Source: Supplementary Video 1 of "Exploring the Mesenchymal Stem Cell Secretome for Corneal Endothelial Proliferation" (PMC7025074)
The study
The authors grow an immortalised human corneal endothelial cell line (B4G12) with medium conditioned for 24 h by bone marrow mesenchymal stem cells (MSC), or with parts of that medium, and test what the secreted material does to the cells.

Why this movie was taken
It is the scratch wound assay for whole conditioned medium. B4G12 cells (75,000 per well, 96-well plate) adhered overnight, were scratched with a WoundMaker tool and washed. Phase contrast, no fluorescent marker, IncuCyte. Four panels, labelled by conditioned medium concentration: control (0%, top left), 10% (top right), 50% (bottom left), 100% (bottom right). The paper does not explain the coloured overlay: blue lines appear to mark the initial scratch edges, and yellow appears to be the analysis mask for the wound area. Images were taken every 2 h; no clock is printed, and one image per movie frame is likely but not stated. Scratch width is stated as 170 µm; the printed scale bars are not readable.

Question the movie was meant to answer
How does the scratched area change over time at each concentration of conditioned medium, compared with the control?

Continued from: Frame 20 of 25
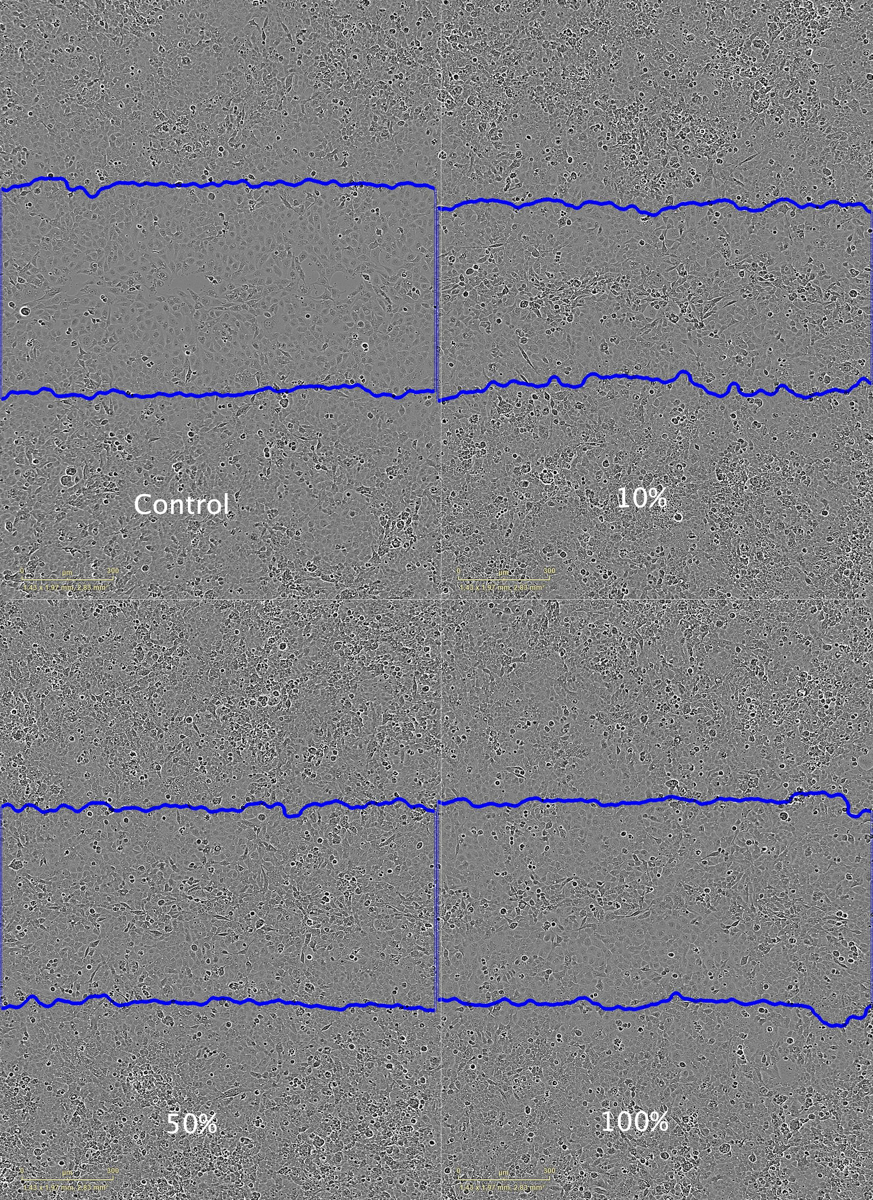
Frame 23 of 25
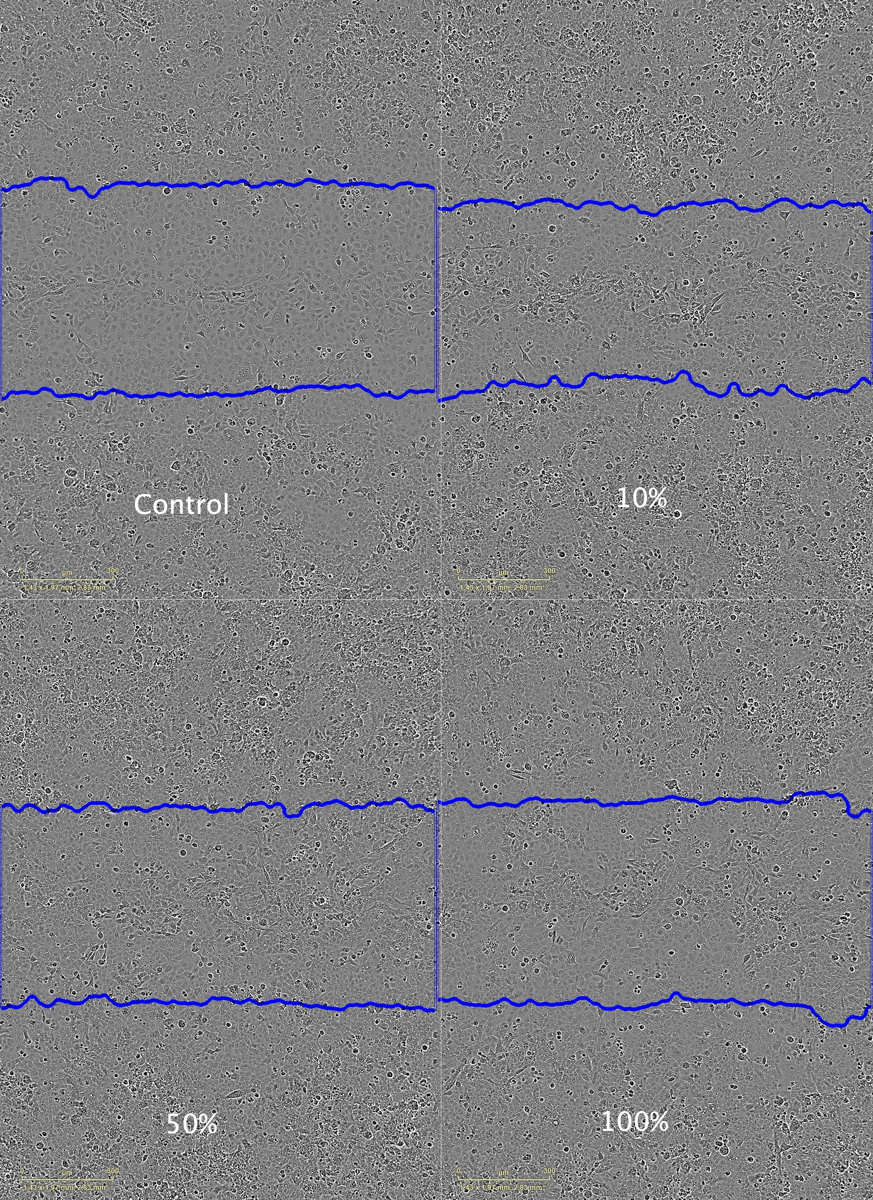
The control sheet has now become continuous: spread cells cover the last midline pockets, completing the hole-filling stage. Elongated, higher-contrast cells lie along the line where the fronts met, partly where the pockets were. This resembles the seam seen earlier in conditioned medium and strengthens the reading of a shared repair sequence run later. Most of the control's new ground is a flat cobblestone of separate-looking, low-contrast cells, still sparser than its flanks, with a few brief pairs of rounded cells that are probably recent divisions.

The conditioned-medium sheets stay closed and change little. Their new ground remains more textured than the control's, perhaps because they have had longer to crowd or divide since closing, or began fuller, so a lasting effect of secreted factors cannot be inferred.

The printed scale puts the initial gaps at about 580–670 µm rather than the stated 170 µm. If images are 2 h apart, each control front averaged about 8 µm/h and conditioned fronts about 13–17 µm/h to full cover, speeds compatible with crawling. In primary human corneal endothelial cells, MSC-conditioned medium likewise raised the wound migration rate, from 0.26 to 0.37 µm/min (PMC3720876).

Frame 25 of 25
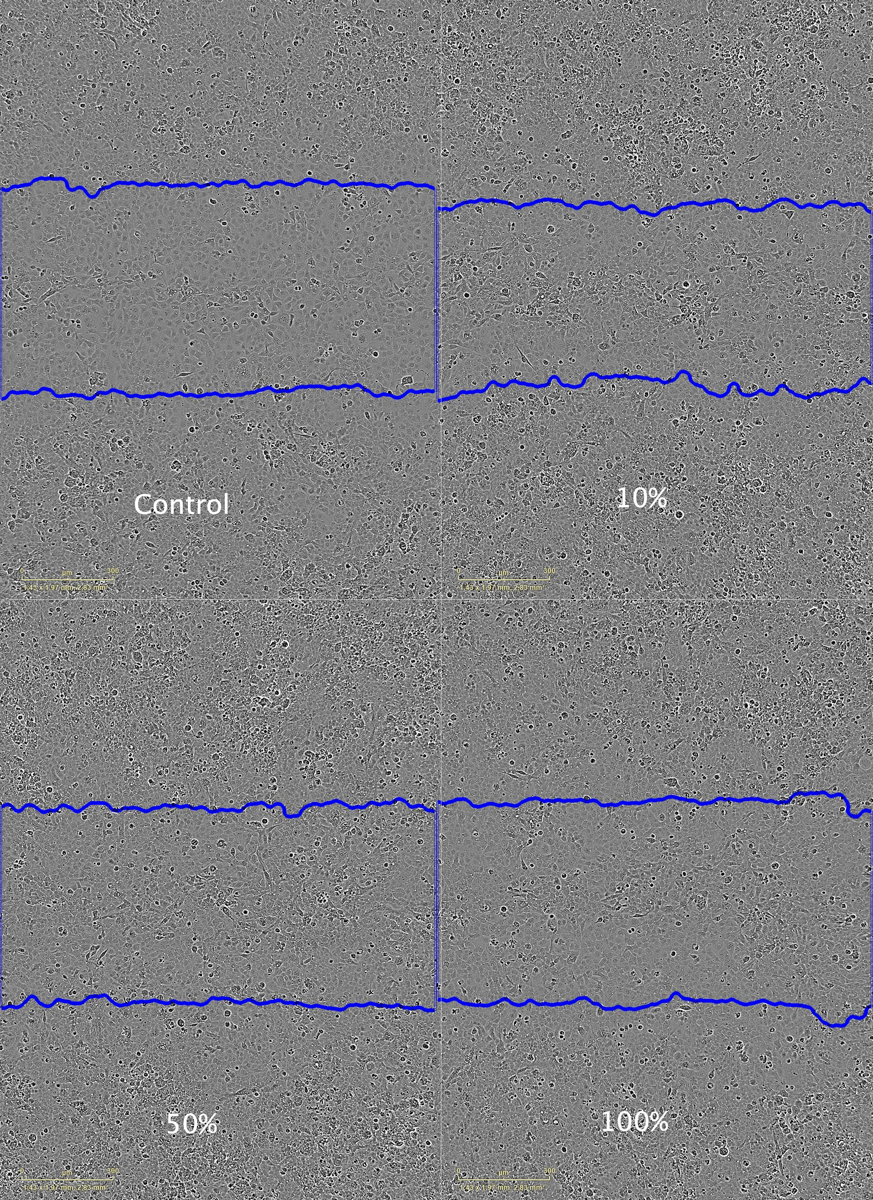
The sheets are closed in all four wells and now settle rather than advance; no gap reopens, so the cover is stable over these last images. In the control, the elongated cells along the midline look slightly less aligned, perhaps because the newest contacts are rearranging, but the change is small. The control's new ground is still a flat cobblestone, sparser than its flanks, and the conditioned wells keep their more textured new ground.

Taken together, the unsupplemented cells could close the wound themselves, and the wells given conditioned medium finished in roughly half the time, with little difference between 10% and 100%. The narrower 10% gap does not explain this, since the wider 50% and 100% gaps sealed even earlier. But the control also began with a flatter sheet holding fewer rounded cells, and with about half as many survivors in its gap, so not all of the delay need come from its medium. Secreted factors probably act mainly by speeding up spreading and migration, although transient rounded pairs suggest that cells also divided. With one well per dose and no functional readout, neither a dose response nor recovery of barrier and pumping can be judged here.

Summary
Corneal endothelial cells form a cohesive sheet. At a cut edge they spread, flatten and crawl into the open space while staying in contact with the cells behind. If each frame is one 2 h image, 51–58% of the conditioned-medium gaps remained at 6 h (frame 4), against 72% in the control. At 10 h (frame 6) 61% of the control gap remained, against a quarter to a third elsewhere. In 10% and 50% medium, the fronts had met across most of the wound by 14 h (frame 8). The sheets became continuous by about 18 h at 50%, 20 h at 100% and 22 h at 10% (frames 10–12). The control advanced more slowly but steadily, still holding just under 30% of its gap at 26 h (frame 14), small pockets at 38 h (frame 20) and none by 44 h (frame 23). All followed the same sequence: advancing fronts, bridging, hole filling. Secreted factors probably sped up motility. Transient pairs of rounded cells suggest some division too, though single divisions were not traced.

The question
The scratched area shrank in every well and closed in roughly half the time with conditioned medium. The movie clearly shows this difference between these wells (frames 4, 6, 8, 14 and 20), and starting width does not explain it, since the 50% and 100% gaps were nearly as wide as the control's. However, the control also began with a flatter sheet holding fewer rounded cells, and with about half as many survivors in its gap (frame 1), so medium is not the only difference. It answers the dose question only partly: 50% sealed first and 10% last, but within two images, and one well per concentration cannot establish saturation or inhibition. In primary human cells, 10%-strength MSC medium matched full strength for DNA synthesis (PMC3720876), which makes early saturation plausible. The mask reports closure too early, notably at 50% in frame 7 and in the control before frame 20, and it reverses the sealing order of 10% and 100%. The mechanism is not answered.

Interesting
First, stranded survivors in the gap spread and appeared to serve as bridges where fronts met (frames 6 and 8), and conditioned wells began with about twice as many. They may give the sheets local anchors or guidance. I am moderately sure of the association, not of cause. Test: label or ablate them, or compare with barrier-insert gaps that leave none.

Second, elongated, high-contrast cells lay along the old midline after closure (frame 14 in conditioned medium; later in the control). They could be crowding, overlap or partial mesenchymal change. The seam is fairly clear; its meaning is uncertain. Test: stain for ZO-1, N-cadherin and α-SMA, with a nuclear label.

Third, cover returned well before density: the control's new ground was still a flat cobblestone, sparser than its flanks, at frame 25, while conditioned wells looked more textured. Secreted factors might promote later infill or division, but earlier closure or fuller starting sheets could also explain it; confidence is low. Test: nuclear counts and EdU, with and without mitomycin C, from matched starting densities and compared at equal times after closure.

